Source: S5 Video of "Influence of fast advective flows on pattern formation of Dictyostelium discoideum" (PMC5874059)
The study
Starved Dictyostelium discoideum amoebae (strain AX2-214) signal to each other with secreted cAMP. The authors let them settle in a microfluidic channel (2 mm wide, 50 mm long, about 0.1 mm high) and pump buffer over them. The flow carries cAMP downstream while the cells stay attached. They compare the patterns with reaction-diffusion simulations.

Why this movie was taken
It is one of a series at different flow speeds, here 15 mm/min. There is no fluorescent marker; contrast comes from cell shape (light bands: elongated cells, high cAMP; dark bands: rounder cells, low cAMP). Three rows show the same channel from above: original dark-field image; subtracted (three images, 1 min, apart) and band-pass filtered image; and local phase of the signal, coloured from -π to π. Buffer is drawn from a reservoir and pumped out at the right, so upstream is left. Images were taken every 20 s; the clock (h:min, time since starvation began) runs from about 4:08 to 6:04. Scale bar 2 mm.

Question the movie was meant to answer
At this flow speed, do signalling patterns appear in the channel, and if so, where do they start, what shape do they have and how do they move?

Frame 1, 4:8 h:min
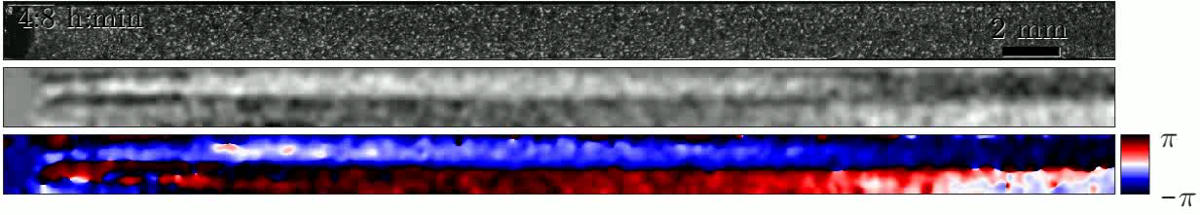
Starved Dictyostelium amoebae lie on the floor of this channel as an excitable sheet, each one able to receive and relay cAMP. In other work, cAMP binding to the receptor cAR1 activates adenylyl cyclase A, and the cell secretes more cAMP. The receptors then adapt while phosphodiesterases degrade the signal, leaving the cell briefly refractory. Repeated every several minutes, this cycle sends waves through still cell layers by diffusion. Here, buffer at 15 mm/min also carries cAMP downstream past attached cells, so a pulse could cross the whole imaged length in under three minutes, within one typical cycle. The experiment asks whether coordinated signalling survives that washing, and where it begins.

At 4:08 the cells are still spread evenly, with no streams or mounds in the dark-field row, yet they are already responding in coordinated groups. The filtered row shows shape-change bands stretched along nearly the whole channel, and neighbours across its width are out of step. Farther downstream the light–dark order across the channel reverses, and the phase shifts gradually along each half. Flow has probably aligned cells lengthwise much faster than diffusion couples them sideways. One frame cannot show where these bands started or which way they travel.

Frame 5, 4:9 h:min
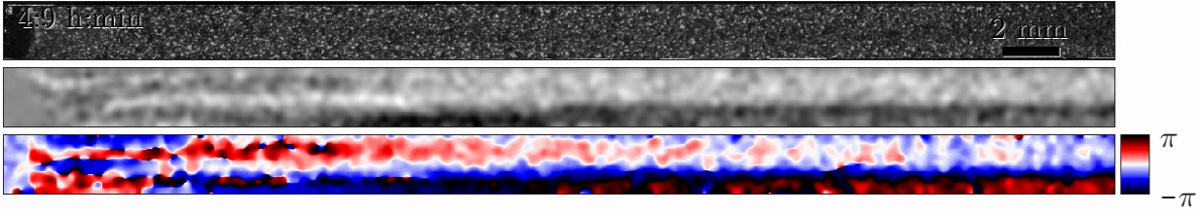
The cells are passing cAMP excitation along the channel in two ways at once: fast with the flow and slowly across it. In the upper lane, cells near the inlet lead and are already leaving the light, elongating state. Cells at the downstream end switch from dark to light within about 80 s, so the phase front covers centimetres at roughly the flow's speed. The cells stay put and evenly spread in dark field. Probably cAMP released upstream is swept over downstream cells, which fire as it arrives.

Sideways, the front creeps toward the lower wall by about 0.3 mm, roughly 0.2 mm/min. That resembles relay waves in still layers, as expected if diffusion and secretion alone carry the signal across the flow.

The reversed order I noted downstream was the tail of an earlier lower-lane response: those cells have now turned dark, later than their upstream neighbours. Near the inlet the stripes remain narrow and broken, but their origin is still unclear.

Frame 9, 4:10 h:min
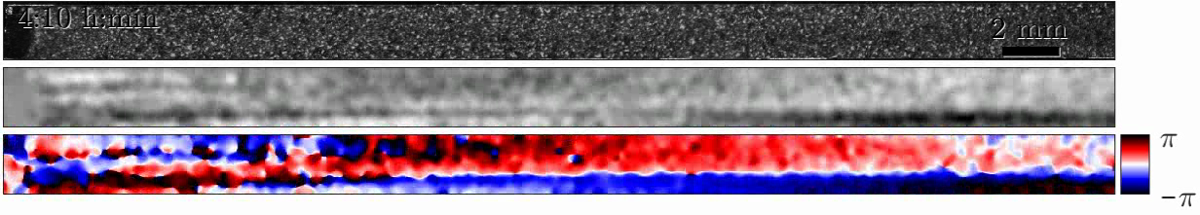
The lower-lane cells are starting their next response, and the new excitation spreads downstream far faster than it crosses the channel. At the lower wall, cells along the upstream half that were darkest at 4:09 have turned light. The most strongly dark, rounded stretch has meanwhile passed to cells roughly 15–18 mm farther downstream in about 80 s, close to the 15 mm/min flow. That supports cAMP being carried over attached cells, with each group responding in turn rather than moving.

Mid-channel, the front from the upper lane advances another 0.2–0.4 mm toward this wall, at about the same pace as before. In the upstream half the dark phase has also shifted inward from the lower wall by roughly 0.3 mm, so excitation is spreading toward mid-channel from that side too. The strip of cells still dark is therefore squeezed between responders on both sides. Probably the wall cells recovered earlier and were excited by cAMP from upstream along the wall.

Upper-lane cells meanwhile leave the light state, upstream first. There the signal is now weak, so the patchy phases probably do not mark separate sources. Stripes persist near the inlet, without revealing where they begin.

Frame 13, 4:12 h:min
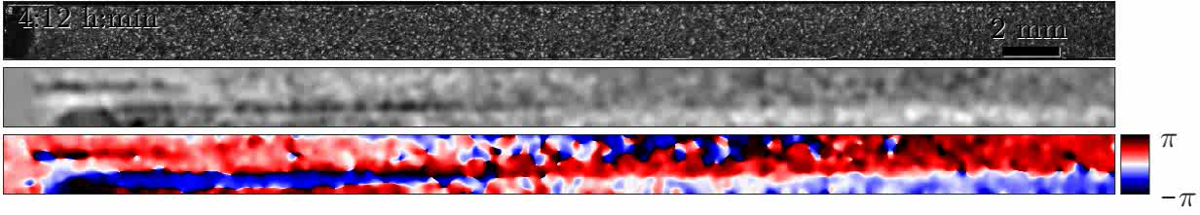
The lower-lane response has now swept the whole downstream half, carried quickly along the channel while it keeps crossing slowly. At 4:10 cells there were strongly dark; within about 80 s that rounded stretch leaves the imaged region, and the same cells brighten as they elongate. Meanwhile the phase boundary with the upper lane moves another 0.2–0.3 mm toward the lower wall, still roughly 0.2 mm/min. Cells near that boundary are therefore probably excited from the side as well as by cAMP arriving along their own lane.

The upper lane is half a cycle out of step. Its downstream cells are rounding, while upstream cells recover and enter a new, faint response. The patchy, low-signal zone between them moves about a centimetre downstream, supporting a passing trough rather than separate sources.

Upstream, wall cells that fired at 4:10 are leaving the light state, and the dark strip beside them lies about 0.2 mm nearer mid-channel. A dark patch at the wall near the inlet is new, but its cause is unclear.

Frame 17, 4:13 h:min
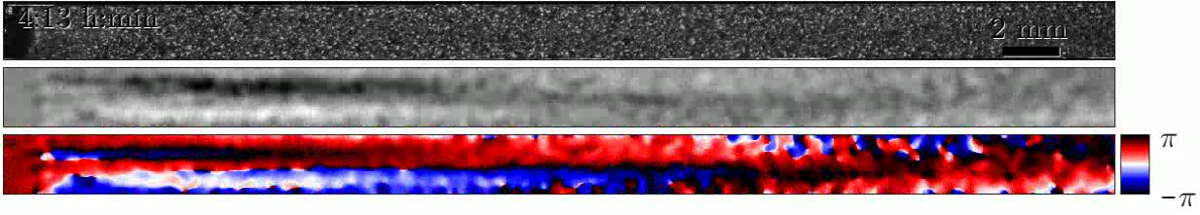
Each lane is now starting its next phase from a narrow upstream strip of cells that leads its neighbours, and the flow draws that lead out downstream. In the lower lane, strip cells that were dark at 4:12 have elongated and turned light. Close to the inlet they do so ahead of the wall cells, which passed through the dark state later. Farther downstream the same dark phase had reached the strip from the wall, so there the strip leads only its mid-channel neighbours. The wall patch near the inlet was part of this cycle, and most of its cells have turned light.

In the upper lane, a thin dark strip of rounding cells extends about 9 mm farther downstream, keeping the lanes out of step. It hardly lengthens at first, then runs out at about 10–12 mm/min, close to flow speed, so the average of about 7 mm/min hides a late start. The pause is probably the time the inlet cells need to build up a response, after which released cAMP is carried over cells ready to answer. The low-signal trough moves on ahead of it, leaving cells light, then past their peak.

Both strips taper toward the inlet, so the timing is probably set there, though no source is resolved.

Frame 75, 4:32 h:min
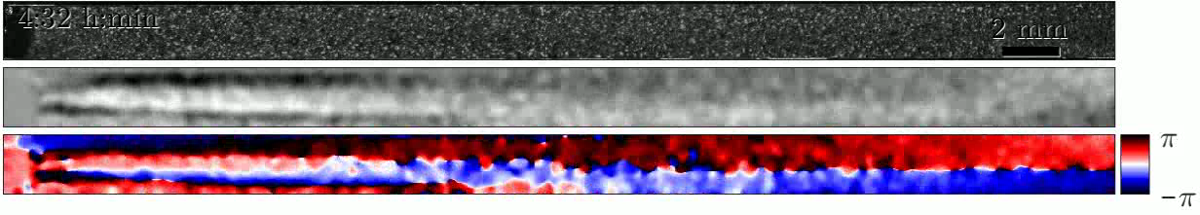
The cells have settled into one travelling rhythm, with each response beginning just inside the inlet along the upper wall. The cycle has shortened from just over 7 min after 4:13 to about 6 min, probably because cells recover faster as they develop, though nothing here reports that. From the inlet the dark, rounding phase sweeps down the upper lane to the outlet at roughly 12–13 mm/min, close to flow speed.

Over the first 15 mm or so, the same strip creeps toward the lower wall at about 0.2 mm/min, so crossing takes about a whole cycle. The old strip still lies near the lower wall as a new one forms above, which explains the stripes. Farther downstream the front crosses faster, at about 0.5 mm/min, and lower-lane cells follow within about half a cycle.

Probably diffusion and secretion carry excitation sideways while flow stretches it lengthwise. The faster crossing downstream could mean that cells there also receive cAMP swept from their own lane. In related models, cAMP-free buffer at the inlet can itself drive such waves; no pacemaker is visible here. Cells remain evenly spread, without streams.

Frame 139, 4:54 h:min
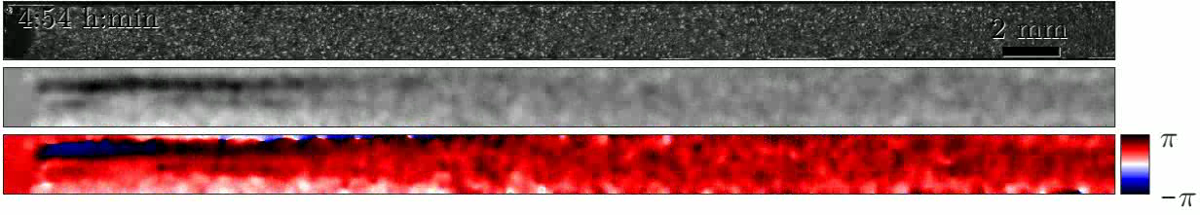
The downstream cells now answer almost as one, instead of as two lanes responding out of step. At 4:54 they are in one phase across nearly the full width, whereas a sharp boundary split them at 4:32. The change came through a second leading site. Around 4:42–4:45 a strip near or just past mid-width sends its own response to the outlet while the upper strip fades. By about 4:48 the two strips, one roughly half a millimetre inside the upper wall and one past mid-width, start almost together just inside the inlet and merge. Both are present again at 4:54, the upper one stronger.

The narrow tip of rounding cells runs to the outlet at roughly 10–13 mm/min, close to the flow. Excitation also spreads toward both walls, so wall cells lag and the front is a long wedge. Even upstream, the lower side is now crossed at about 0.4 mm/min, faster than before. The cycle has shortened to just over 5 min.

Two sites leave less width to cross, which probably brought the lanes into step; whether relay itself sped up cannot be separated from this. In still layers, waves that become more frequent travel more slowly (PMC10027319). Cells remain evenly spread, so this rhythm has not yet gathered them into streams.

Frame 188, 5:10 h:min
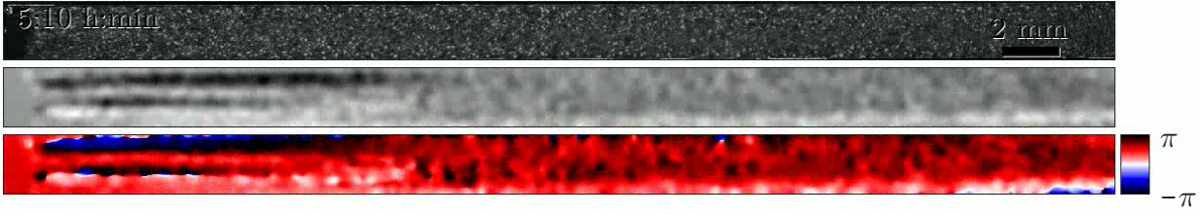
The cells keep one shared wave per cycle of about 5.5 min, and it still starts along two strips just inside the inlet, one near the upper wall and another slightly past mid-width. The second strip is now nearly as strong as the first. Rounding along the upper strip advances downstream at about 12 mm/min, still near flow speed; the lower strip is shorter, and both merge into one front within about a minute.

From there excitation spreads toward the lower wall at about 0.5 mm/min, similar to before. Cells along that wall respond last, about 1.5–2 min after mid-channel cells, so a narrow lagging band remains.

Probably cells near the inlet, receiving little cAMP from upstream, re-excite wherever they recover first, and flow draws each site into a strip. No pacemaker is resolved, and cells remain evenly spread.

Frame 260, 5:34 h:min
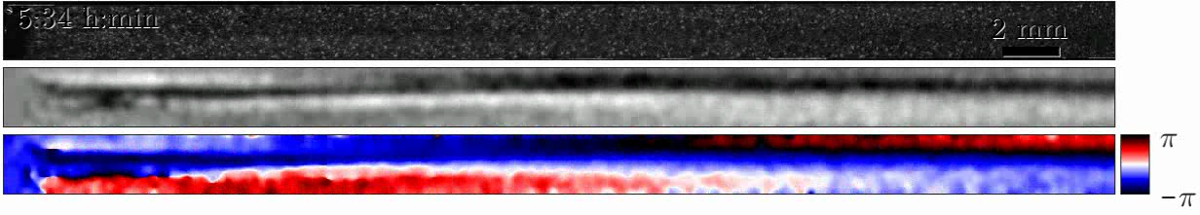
The cells have reversed the wave's crosswise direction: those along the lower wall, which responded last at 5:10, now lead, and the upper-wall cells downstream respond last. The reversal grew out from the inlet. Within a few millimetres of it, lower-wall cells led their neighbours from about 5:12, and by about 5:25–5:31 the same order held along most of the channel. Now lower-half cells near the inlet round up first, and this phase runs downstream at about 12–14 mm/min, still near flow speed. The lower half responds almost together. Excitation then crosses the upper half at about 0.4 mm/min, so the dark band still lies along the upper wall downstream at 5:34.

Near the inlet, upper-wall cells still start a later, weaker response. It approaches the main one from the other side, leaving a narrow dark strip between cells already elongating. Waves meeting like this probably cancel, because cells behind each are refractory.

The cycle is about 5.7 min, little different from 5:10, so the leading site changed without an obvious change in tempo. Probably inlet cells that recover slightly earlier take over. Why they switched is unclear, and cells remain evenly spread.

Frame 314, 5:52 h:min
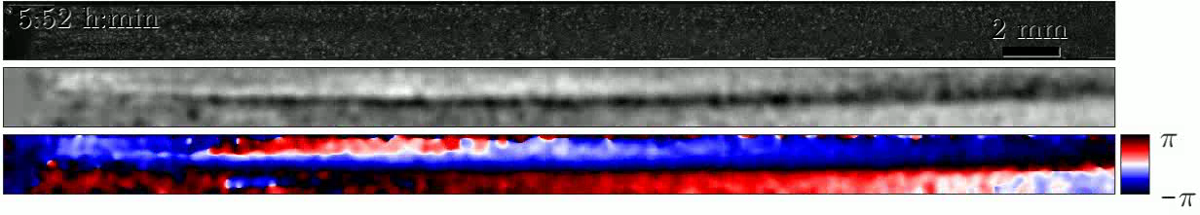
The cells have switched the wave's crosswise direction back: upper-half cells near the inlet, which gave only a later, weaker response at 5:34, now lead, and lower-wall cells fire last. Each cycle, rounding begins in a short strip there and runs down the upper half to the outlet at roughly 13 mm/min. Excitation then crosses toward the lower wall at about 0.4 mm/min, so at 5:52 the dark band lies near mid-width, with cells behind it already elongating.

This nearly mirrors 5:34, and the cycle is still close to that, at about 5.8 min. The relay properties therefore seem nearly stable while the leading site shifts, which favours competing inlet sites over a fixed pacemaker. Why the lead changes is unresolved.

The cells' periodic brightness change in dark field is clearly smaller than at 5:34, most of all in the upstream half, so local responses may be weaker or less synchronous. Near the inlet, faint lines along the flow in dark field could be early streams; elsewhere cells remain evenly spread.

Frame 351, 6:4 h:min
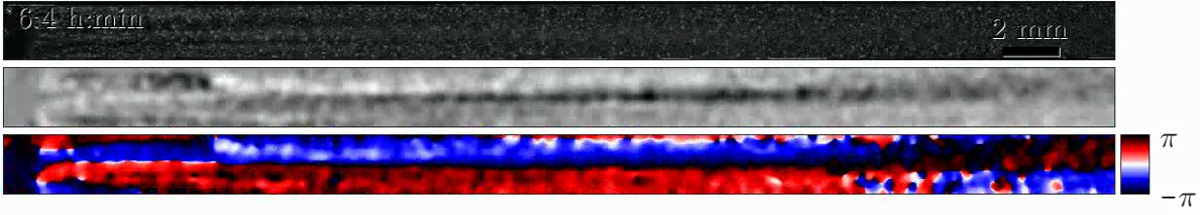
The cells still fire one flow-stretched wave per cycle, but this last one starts along the upper side about 6–7 mm inside the inlet; one cycle earlier, rounding had begun within about 3 mm of it. Rounding appears there around 6:02 and then runs downstream at roughly 12 mm/min. Upper-side cells just upstream follow more than a minute later, so they are not feeding this wave with cAMP. Mid-width cells upstream round at about 6:01–6:02, so they could have set it off from the side. The boundary between the two upper-side groups is unusually straight, but it spans only the upper half, so an imaging seam across the channel is unlikely.

Excitation crossed to the lower wall at 0.3–0.4 mm/min by about 6:02, and a new dark strip lies mid-width at 6:04, a little over 6 min after the last. Relay speed persists while the tempo has slowed slightly. At 6:04 the strip thins near the outlet because its tip is only now arriving there.

Lines along the flow look clearer in dark field upstream, probably early streams; in the authors' longer run at 10 mm/min such upstream lines precede flow-aligned strings of cells. Cells gathering there could disrupt even relay, but streaming as the cause of the shifted origin is a guess.

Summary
Starved Dictyostelium cells act as a fixed excitable sheet. From other work, each cell senses cAMP, secretes more, then stays briefly refractory while phosphodiesterase clears the signal. Here flow probably carries cAMP over attached cells, while diffusion and re-secretion pass it sideways.

At 4:08 the cells already respond in groups stretched along the flow. Until about 4:13 the two sides of the channel fire out of step. By 4:32 they follow a rhythm of about 6 min, shortened from about 7, led by the upper wall near the inlet. Around 4:45 a second leading strip appears, and by 4:54 the downstream cells share one wave per cycle of just over 5 min. At 5:10 two inlet strips still lead; from about 5:25 to 5:34 the lower side leads, and by 5:52 the upper side again. The last wave, at 6:02, begins several millimetres inside the inlet, and the cycle has lengthened to a little over 6 min. Faint lines along the flow, probably early streams, appear upstream; elsewhere the cells remain evenly spread.

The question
Yes: at 15 mm/min the cells produce repeated, channel-length signalling waves. From 4:32 to 5:52 most start in narrow strips at or near the inlet; at 6:02 the start lies about 6–7 mm in. Flow draws each response into a band or long wedge nearly parallel to the channel (4:32, 5:34, 6:04). The leading tip runs downstream at about 10–14 mm/min, slightly below flow speed. Excitation crosses at about 0.2 mm/min upstream early on, and at about 0.3–0.6 mm/min later and farther downstream.

The movie answers shape and movement clearly, but origin only partly. Waves exist before it begins, no source is resolved, and one flow speed cannot show that flow generates them.

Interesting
1. The leading side switches (4:32, 5:34, 5:52), and around 5:34 this happens with little change in period, about 5.5–5.8 min. The first reversal starts near the inlet at about 5:12 and takes two or three cycles to reach the whole channel. Inlet cells may compete, with the earliest to recover leading. The switch is clear; the cause is a guess. Brief local cAMP pulses at one inlet side should reset the lead; uneven inflow or cell density should be checked with beads and cell counts.

2. The two sides fall into step between 4:32 and 4:54, then drift apart again by 5:34. Crossing of the upstream part roughly doubles in speed over the first interval and slows somewhat by 5:52, yet cells farther downstream crossed at about 0.5 mm/min from 4:21. A lasting rise in relay through cAR1 or adenylyl cyclase therefore explains this poorly; a second leading strip, which shortens the path, fits better. I am fairly sure of the timing, less of the cause. Triggering one or two inlet sites at will, with a cAMP FRET reporter, would test it.

3. Late on, the cells' brightness response is smaller, the cycle lengthens, and at 6:02 the origin lies farther downstream while flow-aligned lines grow clearer upstream. In still layers, waves became steadily more frequent as cells began to aggregate (PMC10027319), so the slowing stands out. Streaming may disrupt relay upstream; the authors' 10 mm/min run also shows upstream lines before flow-aligned strings form. The lines are clear, but the shifted origin is seen in a single cycle and the link is a guess. Longer recording, higher-magnification tracking and a mutant that relays cAMP but streams poorly would separate these.

